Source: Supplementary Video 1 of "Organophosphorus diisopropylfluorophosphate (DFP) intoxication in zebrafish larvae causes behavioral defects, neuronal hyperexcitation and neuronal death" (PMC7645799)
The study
The authors expose 5-day-old zebrafish larvae to the organophosphorus compound DFP, an acetylcholinesterase inhibitor, and examine behaviour, brain activity and cell survival.

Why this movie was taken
It is the vehicle control (1% DMSO, no DFP) for a matching recording of a larva given 15 µM DFP. The larva is Tg[HuC:GCaMP5G], a line used to record calcium in brain neurons; GCaMP5G gets brighter when calcium rises. It is paralysed with pancuronium bromide and embedded in agarose. One confocal plane, about the middle of the optic tectum, was recorded after 3 h in vehicle. Single panel; the black-red-yellow-white colours appear to show intensity in one channel (colour scale not explained). Acquisition was 2 images per second, described as a 3-minute recording played at 25 fps; the file has 276 frames, fewer than the 360 expected, so exact timing is unsure. No clock or scale bar.

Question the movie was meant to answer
What calcium activity, if any, is seen in optic tectum neurons of a larva not exposed to DFP, where, and how often?

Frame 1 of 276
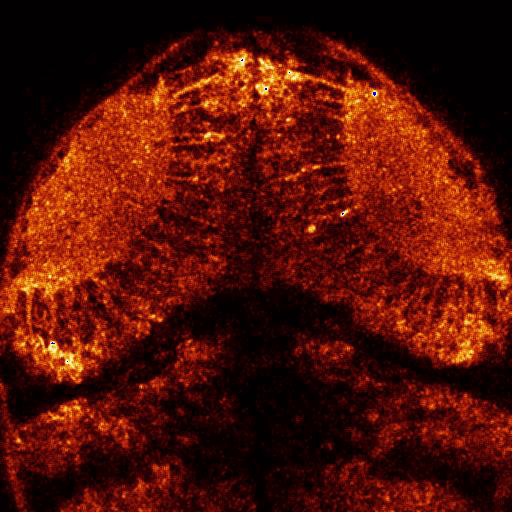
The two halves of the midbrain optic tectum lie either side of the dark midline. In each, tectal neurons pack their cell bodies into the inner periventricular layer and send neurites outward into the neuropil, the broad, evenly bright lateral wedge where they meet retinal axons and one another. Several neurites show as thin lines crossing the cell-body layer. The tissue beyond the dark gap behind the tectum is probably cerebellum and hindbrain.

When these neurons fire, calcium enters through voltage-gated channels and GCaMP5G brightens, fading over roughly a second or more, so at two images per second the movie can catch bursts but not single spikes. Acetylcholinesterase normally clears acetylcholine from cholinergic synapses. Without DFP the enzyme should be working, and this larva sets the baseline for tectal activity. Pancuronium blocks the muscle's nicotinic receptors, stopping movement while the brain stays active.

At this instant the tectum shows no large synchronous discharge: the neuropil glows moderately on both sides and most cell bodies are dim. A few isolated cells and neurites stand out, as do clusters at the front midline and the rear lateral edges. One frame cannot separate firing from high resting calcium or strong reporter expression; only bright spots that later fade or flash will count as activity.

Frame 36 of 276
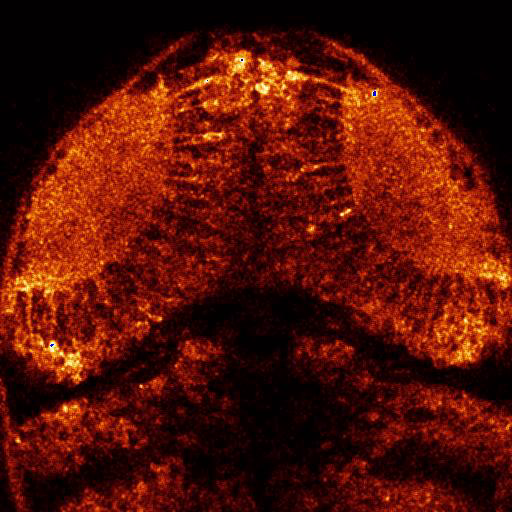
The tectum is mostly at rest through this interval, about 18 s if the two-per-second rate holds, but the left neuropil shows one weak, local calcium rise. About 11 s in, GCaMP5G brightens by roughly a quarter over rest in a small patch at the outer edge, midway between front and rear, and fades within about 2 s while the patch slips slightly rearward. The right neuropil does not follow and fine cell detail stays equally sharp, so a small group of axon terminals or dendrites probably fired; a focus change would hardly pick out one patch. An even fainter rise at the front of the left neuropil appears in essentially one image near the end and remains only a possible event. There is no sign of a synchronous discharge.

The bright clusters at the front midline and rear lateral edges persist, as do most bright neurites. A burst should fade within seconds, so this steady signal probably reflects strong GCaMP5G expression or high resting calcium rather than firing. One bright cell near the front, left of the midline, often appears as a ring with a darker centre, as expected if GCaMP5G fills the cytoplasm but is largely kept out of the nucleus. A round cell body right of the midline and its bright neurite flicker from image to image without any lasting change.

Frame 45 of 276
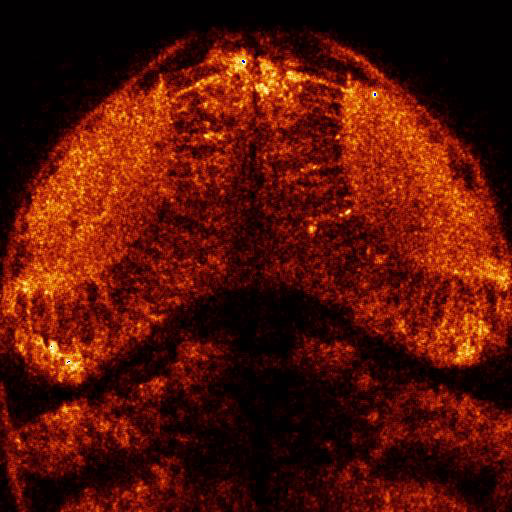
The tectum stays quiet for most of this interval, about 4.5 s at the stated rate, then the signal shifts at its end. The neuropil brightens modestly on both sides, by about a fifth on the left and half that on the right, while many fine neurites crossing the cell-body layer lose definition. Synaptic input to tectal dendrites could raise neuropil calcium this quickly, but it would not make neighbouring neurites fade together. A slight tissue movement bringing a different depth into focus probably explains at least part of the change, so I would not yet call it a discharge. A calcium rise should decay within seconds; a focus shift may persist.

In the rear right cell-body layer, one round cell brightens gradually by roughly half over the first 2 to 3 s and stays so. The rise comes before the blurring, while the rest of the layer keeps its sharpness, so slow calcium accumulation in a single tectal neuron is a fair candidate, although it is dim and close to the noise.

The round cell right of the midline stays as bright as before, which fits steady signal.

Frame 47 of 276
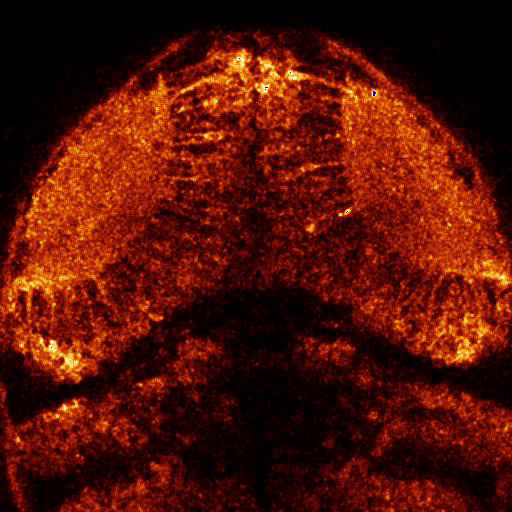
The tectum returns to its resting appearance within about a second. The neuropil on both sides drops back close to its earlier level, while neurites crossing the cell-body layer sharpen again, and ring-shaped cell bodies with dark, probably nuclear, centres become clearer at the rear right. Falling calcium could dim the neuropil, but it would not sharpen many neurites and cell outlines together. The tissue has probably shifted slightly in depth and come back; skeletal muscle is paralysed, but the heartbeat, settling in the agarose or an incompletely blocked movement could still shift the brain. A small, brief synaptic response in the neuropil cannot be excluded, but there is no sustained synchronous discharge.

The rear right round cell, noted as staying distinct, has now faded to its resting level. Because the focus has returned and the cell has not, its calcium probably did fall, which modestly strengthens it as a candidate for single-neuron activity. The bright cell and neurite right of the midline persist, again favouring steady signal over a burst.

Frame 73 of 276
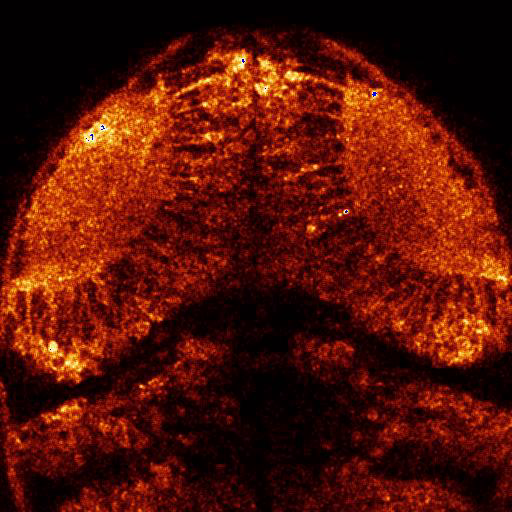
The front part of the left tectal neuropil now shows the first strong calcium rise of the movie. Much of the preceding 13 s is quiet in the tectum, but just after the tissue jolt a few cells behind it, probably in the cerebellum or hindbrain, flash: one on the left and one on the right roughly double their GCaMP5G signal and fade within about 1.5 s, with the focus already restored. They may belong to an attempted movement or to a response to the jolt, but that is a guess.

In the left neuropil, GCaMP5G then nearly doubles within one image, about 0.5 s at the stated rate, most strongly at the outer edge and more weakly inward toward the cell-body layer. The right neuropil stays at baseline and the tissue does not move, so this is a genuine calcium signal.

In other work, retinal axons end mainly in the outer neuropil and map the visual field, with temporal retina projecting to the front tectum. A local burst in these axons, or in the tectal dendrites they contact, could therefore explain the patch; HuC-driven GCaMP5G may label both. Whether light or spontaneous firing triggered it is unknown. One cell body near the midline on the same side is already brightening slightly; decay within seconds would support a transient in both.

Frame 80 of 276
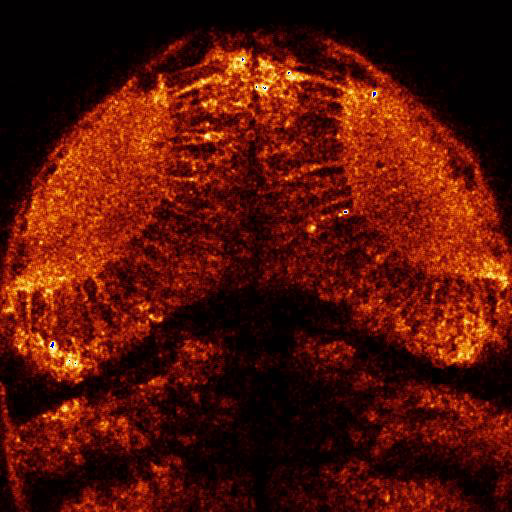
The calcium rise in the front left tectal neuropil ends on its own, which supports reading it as a true transient. GCaMP5G stays bright along the outer edge for about half a second at the stated rate, drops sharply by one second, and within two seconds matches the surrounding neuropil. As firing stops, pumps and exchangers probably clear calcium from the axons or dendrites, and the sensor's own slow calcium release would stretch the visible decay.

The activity reaches at least one tectal cell body. A cell in the left periventricular layer, close to the midline, doubles its signal one image after the neuropil peak and then fades over about 2 to 3 s while the tissue around it keeps its sharpness. Its delay and smooth decay fit a tectal neuron driven by the burst, although a cell body's calcium may simply rise more slowly than that of its dendrites. Other nearby cells stay dim and the right neuropil stays at baseline, so only a small share of the neurons in this plane respond. Local inhibition could have contained the rest, but the movie cannot test that.

The bright cell left of the midline persists.

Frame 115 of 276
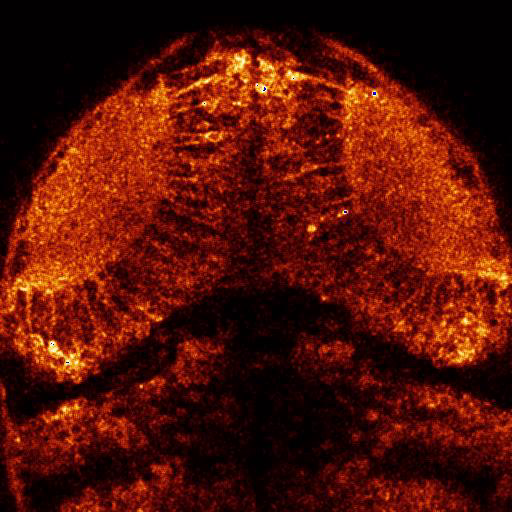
The tectum returns to rest after its first strong burst and stays there for about 17 s at the stated rate. Neither neuropil surges again: the most that appears is a flicker of one or two images in a small outer patch on either side early on, too brief to call a burst. No cell body clearly flashes. One strong event and one weak one in nearly a minute suggest sparse, local activity, as expected if acetylcholinesterase and inhibition keep excitation in check, although this movie tests neither. In other work, spontaneous tectal firing in undisturbed larvae is also sparse (PMC6021757).

The round cell right of the midline and the bright beads on its nearby neurite remain bright throughout. Such lasting signal fits strong GCaMP5G expression; chronically high calcium in a stressed neuron is possible but unproven.

Late on, a row of small beads appears in the front right cell-body layer, probably along a neurite, and the bright cell left of the midline shows its ring again; a slight depth shift is likelier than firing.

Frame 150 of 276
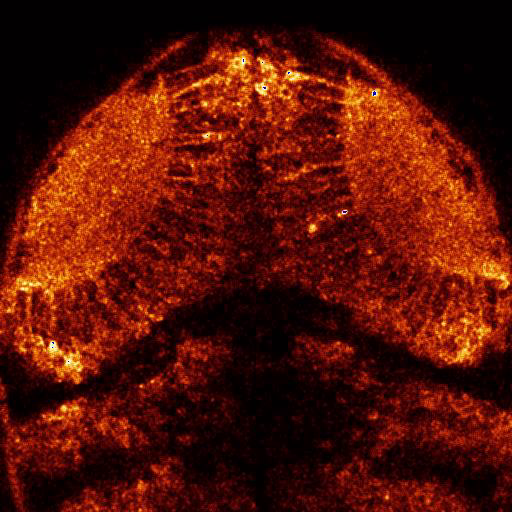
The left tectal neuropil breaks a long rest with two weak, local calcium rises in an interval of about 17 s at the stated rate. The first brightens by about a fifth in the outer neuropil, roughly two thirds of the way toward the rear, and lasts about 1.5 s. About 3 s later a second, smaller but brighter patch lights at the outer edge midway along the tectum, gains about a third, and is nearly gone half a second after its peak. The right neuropil does not follow, and cell detail stays sharp, so these are probably small groups of axon terminals or dendrites firing rather than focus changes. No cell body clearly flashes. Because the two patches lie apart, different inputs probably drove them. Firing too weak for GCaMP5G to report would still be missed, so a resting neuropil is not necessarily a silent one.

The beads along the front right neurite become faint within several seconds, without a preceding flash. Over the same interval, the bright cell left of the midline loses its ring and becomes a compact spot. Falling calcium would dim this cell rather than hide its dark, probably nuclear, centre, so slow depth drift through its cytoplasm is likelier. The round cell and beaded neurite right of the midline remain bright, again favouring strong reporter expression or lasting high calcium over repeated bursts.

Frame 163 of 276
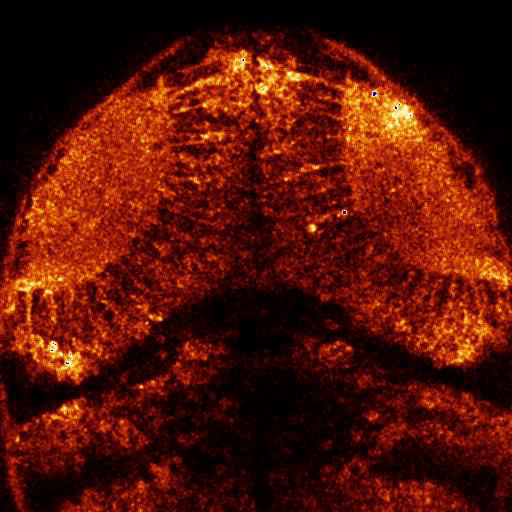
The front part of the right tectal neuropil now produces the second strong calcium rise of the movie and the first seen on this side, roughly mirroring the site of the first strong left burst about 45 s earlier at the stated rate. After about 5.5 s of rest, GCaMP5G climbs from baseline within one image, about 0.5 s, most strongly at the outer edge and more weakly toward the cell-body layer. The left neuropil does not rise with it.

In zebrafish, each tectum receives its retinal axons only from the opposite eye (PMC6021757), so separate bursts in the two retinotectal pathways could activate matching sites at different times. Tectal dendrites or other inputs could also carry the signal, and its trigger is unknown. A spot in the right cell-body layer brightens slightly with the burst, but most cell bodies stay dim, so the response again looks local rather than a tectum-wide discharge.

Fine detail in the tissue keeps its usual sharpness, so a focus change does not explain this one-sided patch. Decay within seconds would confirm a transient.

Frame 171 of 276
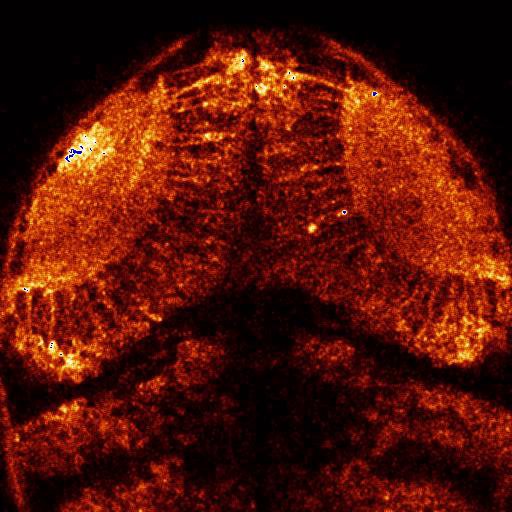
The right tectal transient ends, and about 2.5 s later the left neuropil fires alone. On the right, GCaMP5G stays high for about half a second at the stated rate, falls to under a third of its peak rise by 1.5 s and is near baseline by 2 s, confirming a transient. A spot in the right cell-body layer beside the patch nearly doubles and fades over the same 2 s, probably a tectal neuron or its neurite following the burst. Both sides then rest until the left neuropil, a little over a third of the way back, doubles its signal within one image, about 0.5 s, saturating at its outer edge.

This third strong event also brightens a thinner inner band beside the cell-body layer, with a dimmer zone between. Such layering suggests activity in particular synaptic layers: in other work, retinal axons end mainly in outer layers, with some in deep ones, and tectal neurons can branch in both (PMC7550190). Axons, dendrites or both could therefore carry this signal.

Two cells in the left cell-body layer begin to brighten in the same image, too weakly so far to call spiking. The two sides' alternation may be chance; the left patch also lies somewhat further back than the right one, so the sites match only roughly.

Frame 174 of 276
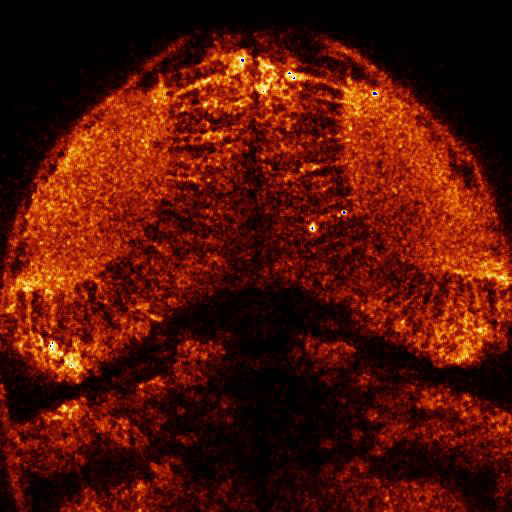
The left neuropil's calcium transient ends within about 1.5 s at the stated rate, confirming the third strong event as a brief local burst. GCaMP5G is still strong at the outer edge after 0.5 s, although the patch has shrunk; by 1 s only a faint rim remains, and by 1.5 s it is close to the surrounding level. The inner band beside the cell-body layer is weaker at 0.5 s and nearly gone by 1 s, probably because it rose less.

This time tectal cell bodies clearly respond. A ring-shaped cell in the left cell-body layer, near the neuropil border, more than doubles its signal one image after the neuropil peak and fades over about 2 s. The cell nearer the midline that followed the first strong burst rises again, by a little under half. The surrounding neurites keep their sharpness, so a depth shift is a poor explanation. These neurons were probably driven past threshold by the neuropil input, although calcium entering without spikes cannot be excluded.

The signal retreats in place rather than travelling, and the right neuropil stays at baseline. That makes three strong events in roughly 87 s, besides three weak ones on the left.

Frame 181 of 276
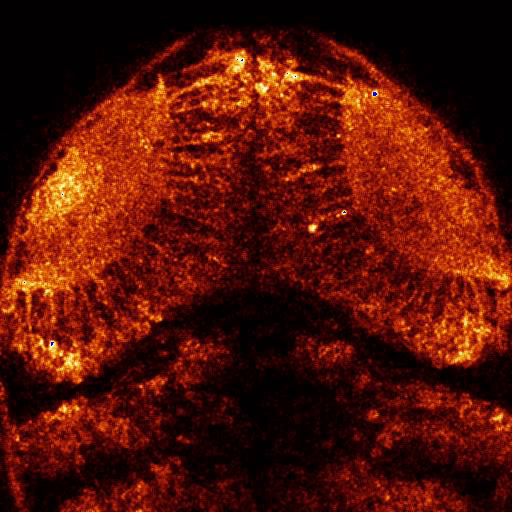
The left tectal neuropil fires again on its own, about 5 s after its last burst began at the stated rate. It first rests for roughly 3 s, with only a trace of rim signal at the outer edge. GCaMP5G then rises by about 60 per cent in a compact outer patch within one image, about 0.5 s. Such a fast rise fits many axon terminals or dendrites becoming active nearly together.

The patch lies about a fifth of the neuropil's length further back than the last left burst, and the two barely touch. A neighbouring group of inputs has therefore fired rather than the same one re-engaging; on the retinal map this would be a different part of the visual field. The inner neuropil beside the cell-body layer rises only weakly so far. The right neuropil stays at baseline and no tectal cell body clearly flashes.

Behind the right tectum, probably in the lateral cerebellum or hindbrain, a single cell has been brightening steadily since the last left burst died away and now stands about two and a half times above its resting level. Such a slow climb is unlike the tectal transients and suggests sustained firing in that neuron.

This is the fourth strong event in about 90 s. The last three fall within about 9 s, after 45 s with only two weak rises. That clustering could reflect a passing rise in excitability or sensory drive, or chance.

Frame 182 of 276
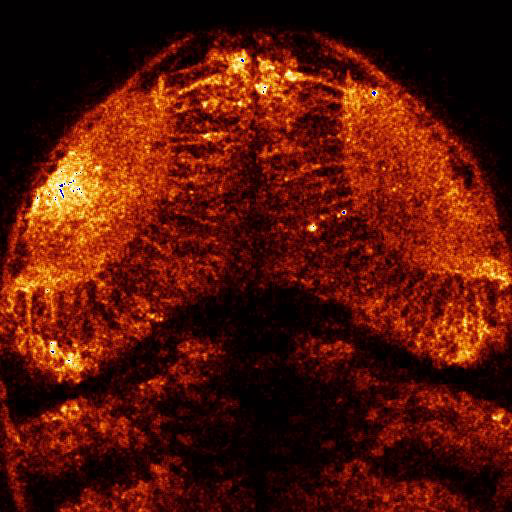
The left tectal burst is still building: within one more image, about 0.5 s at the stated rate, GCaMP5G climbs from about 60 per cent to about double its resting level and saturates parts of the patch. The rise therefore spans at least two images. Continued firing could be adding calcium faster than it is cleared, but the sensor's own lag, or a burst that began late in the previous image, could also stretch it.

The active territory also fills out to the tectum's outer edge and, more weakly, backward and inward through the neuropil, where the deep part toward the cell-body layer gains about half. More axon terminals or dendrites may be joining in, including those in deeper synaptic layers, though weakly active ones may simply have become detectable.

The right neuropil stays near baseline and no tectal cell body clearly flashes. The bright cell behind the right tectum stays high at about two and a half times rest. Its long, steady rise began before this burst and the tissue has not changed focus, so it reflects calcium in that neuron rather than refocusing.

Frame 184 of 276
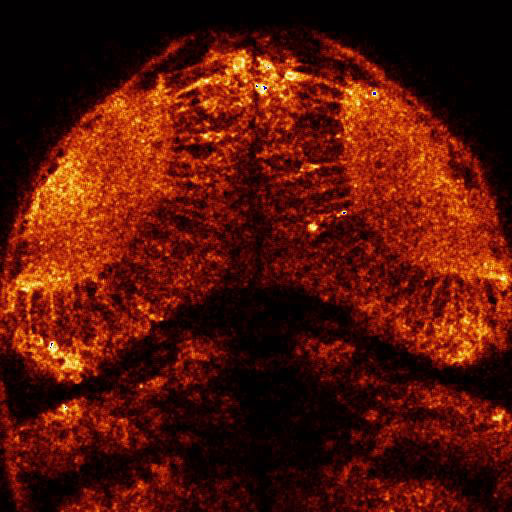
The left tectal burst peaks and collapses, confirming the fourth strong event as a brief local transient. GCaMP5G at the outer edge keeps about three quarters of its rise after 0.5 s at the stated rate and a little over 40 per cent by 1 s, when a modest rim is all that stands out. Decline starting straight after the peak suggests that firing has stopped or slowed sharply, leaving calcium clearance and the sensor's own decay to set the tail.

The weaker signal behind and inward of the patch fades along with it, which supports genuine recruitment of neighbouring neuropil at the peak. No wave travels onward, the right neuropil stays near baseline, and no tectal cell body convincingly flashes.

Late on, the bright cell left of the midline regains its ring and a short neurite segment stands out in the right cell-body layer. These are small changes in fine detail rather than firing. The cell behind the right tectum stays at its high plateau while the tectal burst dies, so its activity is independent of this patch.

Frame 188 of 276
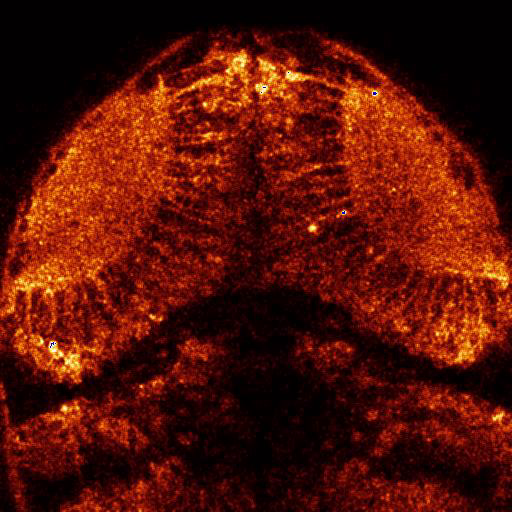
The left tectal neuropil finishes recovering from its fourth strong burst and returns to rest. The GCaMP5G rim left at the outer edge loses more than half its remaining rise within about 0.5 s at the stated rate and blends into the surrounding neuropil by 1 to 1.5 s, so the whole decay from the peak takes roughly 2 s. That resembles the earlier events and fits calcium clearance plus slow sensor decay after firing stops. The signal neither rebounds nor spreads, so this circuit does not slide into sustained or repetitive discharge over these 2 s, and the right neuropil stays at baseline.

No tectal cell body clearly flashes. Behind the right tectum, by contrast, the single bright cell holds at nearly three times its resting level throughout. Cerebellar or hindbrain neurons can fire for long periods, so sustained spiking is likely, although slow calcium release or handling in that cell could do the same. It shows that this preparation and sensor can report prolonged activity where it occurs, which makes the brevity of the tectal bursts more meaningful.

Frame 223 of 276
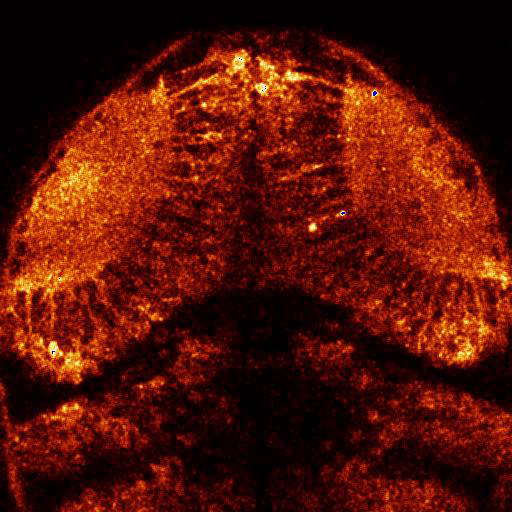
The left tectal neuropil shows a fifth clear local calcium rise, after about 17 s at the stated rate with no strong burst on either side. GCaMP5G brightens within the last image by nearly half in the outer neuropil midway between front and rear, close to the site of the last left burst. The patch is diffuse and far from saturation, so fewer axon terminals or dendrites may be active. Fading within seconds would confirm a transient.

The quiet stretch was not silent. About 4 s in, a weak patch at the right outer neuropil rose by about a sixth for roughly 1 s. The cell behind the right tectum held near three times its resting level for the first 4 to 5 s, then declined to rest about 13 s into the interval, ending some 20 s of sustained activity.

On the right, a faint outer band also stands out as the left patch lights. It is too weak to call a response, but if real, both tecta would be active together, perhaps through shared visual or brain-wide input.

One cell in the rear left cell-body layer is slightly brighter, too little yet to call firing. The roughly 20 s since the last strong burst peaked suggests the earlier cluster was a passing episode rather than escalating excitability.

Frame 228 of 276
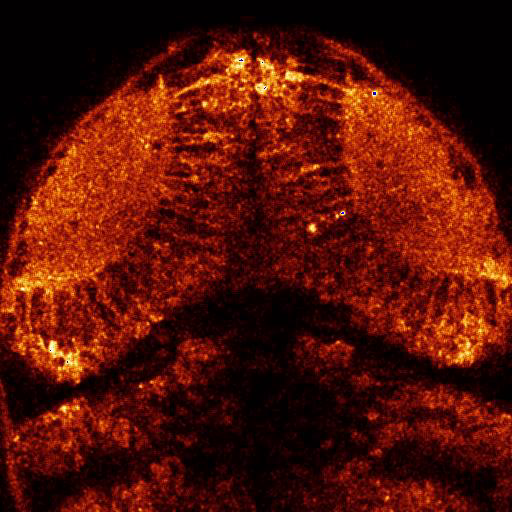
The left tectal neuropil's fifth strong calcium rise ends, confirming it as a brief local transient. GCaMP5G stays moderately bright for about 0.5 s at the stated rate, with a weaker inner band beside the cell-body layer, falls clearly to a weak patch near the outer edge by 1 s, and nearly matches the surrounding neuropil by 1.5 s. The patch never approaches saturation, so this burst was weaker or recruited fewer axon terminals or dendrites than the previous one. Its decay resembles the earlier ones, as expected if calcium clearance and sensor kinetics set the tail whatever the burst's size.

The faint band in the right neuropil is gone within one image, so joint activity of both tecta remains unsupported.

A cell body in the rear left cell-body layer rises with the burst, peaks about 1 s after it began at roughly 60 per cent above rest, and fades over the next second or so. A spot near the left midline also brightens briefly. The rear cell's course, without any change in focus, fits a tectal neuron joining the local burst. That makes five strong local events in roughly 114 s, four of them on the left, plus at least four weak ones, three left and one right.

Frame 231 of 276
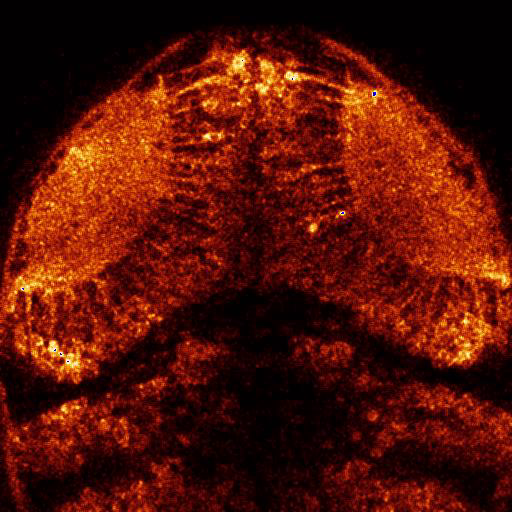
The left tectal neuropil appears to be starting a sixth strong local calcium rise, about 4 s after the fifth was seen at the stated rate. It rests for roughly 1 s, then GCaMP5G brightens by about 40 per cent at the outer edge within one image, about 0.5 s, and more weakly just inward. The patch is still moderate, so the burst may be small or only beginning. Fading within seconds would confirm it.

The left tectum also fired twice about 5 s apart earlier, so its bursts may come in pairs, through repeated retinal or other input or briefly raised excitability. The two members of each pair light different patches, however: this one lies further forward than the last, whereas the earlier pair moved rearward. No single circuit is simply repeating itself, and two such pairs could still be chance.

The right neuropil stays at baseline. In the left cell-body layer, a short neurite segment and a cell near the midline brighten slightly in the same image, too little so far to separate the start of a tectal neuron's response from noise. No cell body clearly flashes.

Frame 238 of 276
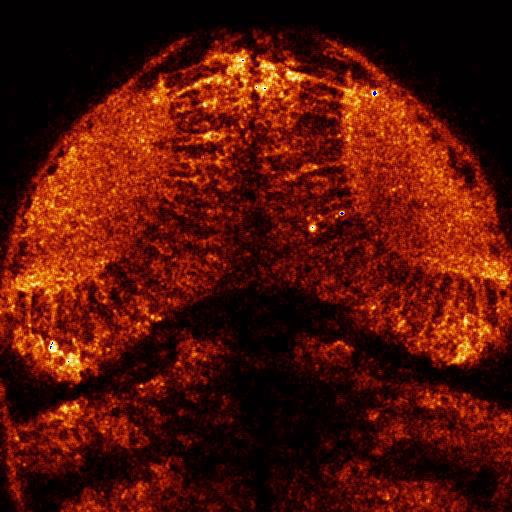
The left tectal neuropil's sixth strong burst is confirmed, tectal neurons respond to it, and activity appears to shift along the tectum. GCaMP5G partly saturates the outer patch, about 40 per cent of the way back, within 0.5 s at the stated rate, with weaker signal reaching inward to the cell-body layer, then falls sharply over the next 0.5 s. As this patch fades, neuropil further back along the outer edge brightens; by 2 s this is the main patch, about a third above rest, and by 3 to 3.5 s it has largely faded. The rear patch overlaps the site of the fourth burst.

Neighbouring axons or dendrites probably became active in sequence. In other work, small moving objects drive such shifts across the retinotopic map, but no stimulus is described here; spontaneous sequential firing or two separate local bursts are also possible.

Several left neurites crossing the cell-body layer beside the patch brighten together with the burst. At least two cell bodies there follow, one doubling and one rising by about 80 per cent, both peaking one image after the neuropil and fading over 1 to 2 s. One is the ring-shaped cell that also followed the third burst. Because these neurites belong to periventricular cells, tectal neurons themselves probably responded. The right neuropil shows no comparable burst.

